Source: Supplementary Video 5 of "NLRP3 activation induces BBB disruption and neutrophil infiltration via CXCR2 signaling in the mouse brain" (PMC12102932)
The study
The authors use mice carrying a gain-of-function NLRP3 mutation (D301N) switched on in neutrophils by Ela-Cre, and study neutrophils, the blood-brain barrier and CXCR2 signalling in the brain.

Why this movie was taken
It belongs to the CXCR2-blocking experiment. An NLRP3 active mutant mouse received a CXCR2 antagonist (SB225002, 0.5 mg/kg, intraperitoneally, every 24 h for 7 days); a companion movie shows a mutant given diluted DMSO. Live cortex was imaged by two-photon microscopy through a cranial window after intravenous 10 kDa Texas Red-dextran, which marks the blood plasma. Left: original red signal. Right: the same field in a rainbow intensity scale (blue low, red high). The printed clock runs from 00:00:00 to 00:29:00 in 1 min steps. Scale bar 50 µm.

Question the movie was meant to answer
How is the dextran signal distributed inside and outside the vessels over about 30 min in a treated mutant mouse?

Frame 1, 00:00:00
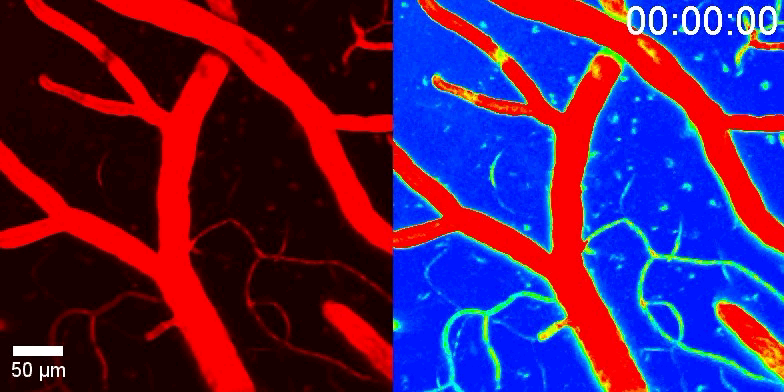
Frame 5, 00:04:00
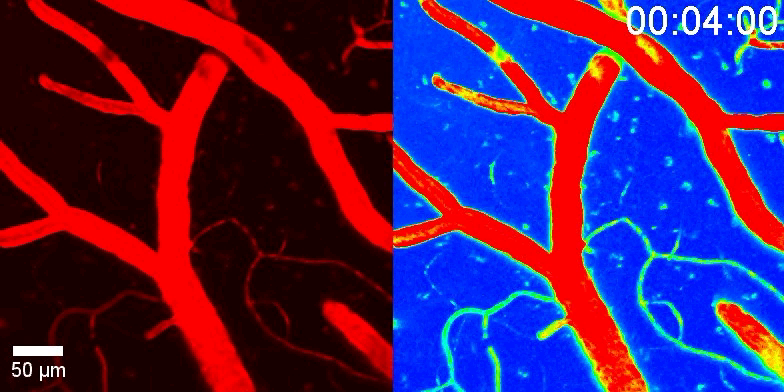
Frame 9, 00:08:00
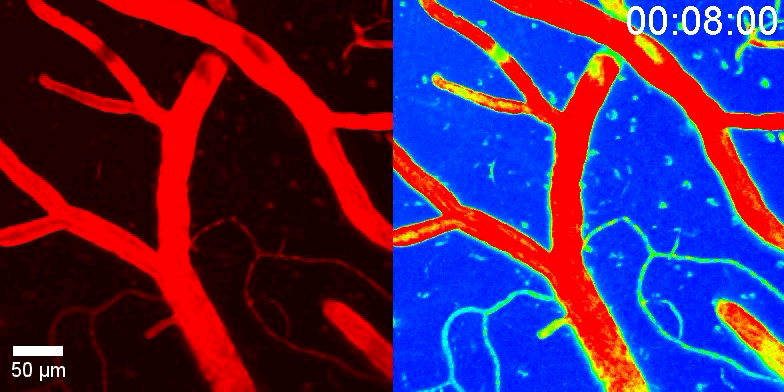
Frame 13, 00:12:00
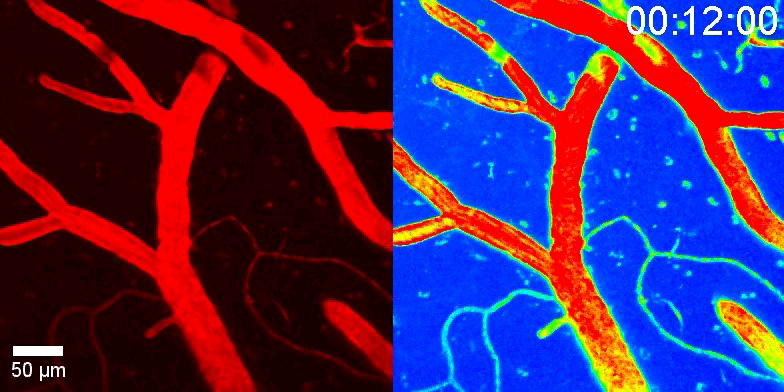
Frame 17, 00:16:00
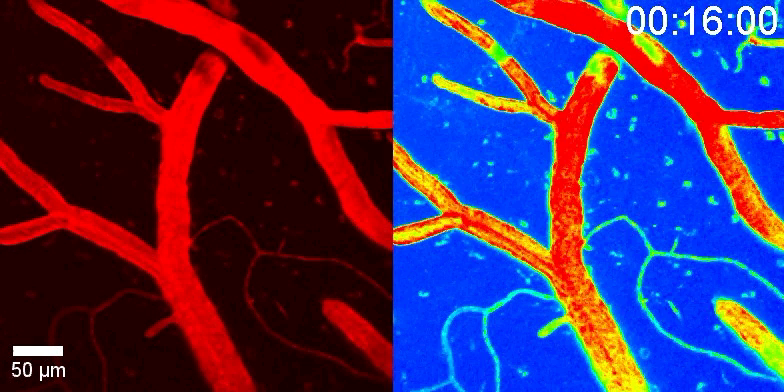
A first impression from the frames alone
Diffuse tissue signal rises without a halo while plasma falls. Seen: the parenchyma brightens slowly, by about a third according to the notes, with no cloud or widening rim, while vessels lose saturation. Known: blur from vessels should fall with plasma. Inference: a weak, widely distributed leak, perhaps across many capillaries or below the plane, would give this pattern and would mean CXCR2 blockade leaves a residual leak that looks different from focal clouds. Detector offset drift or rising autofluorescence would also look uniform.

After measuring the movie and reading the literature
Treated brain still brightens slowly and evenly
In one mutant mouse given a CXCR2 blocker, the tissue between brain vessels brightens slowly and evenly for half an hour while the dye in blood fades, which fits a small leftover leak that the paper's own graph already shows but its text does not discuss.

First, what is missing: no tracer-free recording and no large co-injected dextran exist for this field, so the cause of the rise is untested.

What is seen is firm. In the one treated movie, tissue away from vessels brightens in 116 of 116 tiles after drift correction, 9.3 to 16.6 on a 0-255 scale recovered from the rainbow colours, while initially unsaturated lumens fall from 164 to 103. The rise is nearly equal from 8 to 118 um from large vessels, with no rim or cloud. The reader's 'about a third' holds in the red panel, but that panel has only a couple of codec levels in tissue, so the percentage means little.

The four sister movies help. The control mouse rises in only 13 of 95 tiles, with a flat mean. Both untreated mutants rise nearly everywhere, more than twice as fast and with growing texture. The LPS mouse rises in 25 of 104 tiles, near large vessels. Per unit of plasma exposure the treated rise is about 45% of the untreated mutants', only indicative because depths and display settings differ.

I favour a small residual entry of 10 kDa dextran (about 55%). It rises while plasma falls, and slows as plasma falls, though the DMSO movie does not show that relation. Several measurements speak against it or fail to help: no gradient from visible capillaries, so the reader's 'many capillaries' is unsupported; texture and pixel variance fall; the dimmest pixels lift, as a drifting pedestal would make them; and Evans blue in treated brain is no higher than in the separate control. Haze from tracer outside the plane (20%) and offset drift (15%) remain open.

The paper already plots this. Fig 5C shows the treated curve climbing, by eye from about 6 to 24 units, three mice per group, against 97 to 172 for vehicle; the control goes from about 5 to 10. Supplementary Fig S1 illustrates the analysis on this very field, and its table rises in 5 of 5 regions, though region values do not match the movie. The text says permeability was 'effectively restored'.

Diffuse parenchymal filling is known: small tracers in ApoM-deficient mice, dextran after stroke. SB225002 also protects only partially in culture. What is left as new is the even form in one field. The finding is real, already plotted, and of modest interest.

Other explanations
1. Detector offset drift, about 15%. For: even rise, floor lifts, not scaled to baseline (tile r -0.30), variance does not grow (compression weakens this). Against: absent from the control and from most of the LPS field (25 of 104 tiles), slowing with plasma, averaged treated curve rises. Those were other sessions, so not excluded. 2. Dextran above or below the plane (dura, subarachnoid fluid, window surgery) adding haze, about 20%. For: even, textureless, no gradient from in-plane vessels, surgery exposes the brain. Against: the control window shows little (13 of 95 tiles). It would be tracer, but not proof of a parenchymal barrier leak. 3. Rising autofluorescence, about 5%: untested; control shows none. 4. Vessel blur or scatter: rejected, wrong sign. 5. Gain or laser increase: rejected, lumens fall. 6. Drift carrying vessel rims into tissue: real locally (raw ROI 1 +16.3, registered +7.9), but the far rise survives registration. Other, about 5%.

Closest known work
PMC12102932 (opened, source) is nearest: the same rise is plotted in Fig 5C and not discussed. What is left as new is only its even, halo-free form in one field. PMC6877292 (opened passages), ApoM mice: 30 min two-photon parenchymal curves with plasma decay; small tracers rise steadily though changes were not apparent in raw images; 10 kDa dextran did not rise. Same readout, different cause, and it shows 10 kDa is normally retained. PMC11017501 (opened passages), stroke: extraluminal dextran grows over time, a 'diffuse parenchymal' increase noted in a capillary-bed video, no extravasation after sham; 70 kDa, different injury. PMC11274668 (opened passages): SB225002 attenuates albumin leakage in LPS encephalopathy and only partially attenuates CXCL1-induced permeability in vitro; no live tissue curve. PMC7753044 (opened passages): same type of imaging with 70 kDa dextran for vessel outline; no permeability curve in the passages read. PMC4438521 (not opened, abstract opening only).

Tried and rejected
Red-panel intensity alone (codec steps; replaced by hue). Pixel variance as a photon test: came out against tracer (2.63 to 1.46), weak because of compression. Texture test for unlabelled cell bodies: mutants gain texture (12.4 to 24.9; 25.6 to 46.8), the treated movie loses it (2.8 to 1.5); superficial layers have few cell bodies (the latter is established knowledge). Distance from capillaries: flat, against a visible capillary source. Cumulative-plasma fit: favours influx in treated and mutant PBS, not in mutant DMSO, LPS or control. Matching the S1 table by region failed. No near-identical consecutive frames. Bright puncta were masked, not analysed.

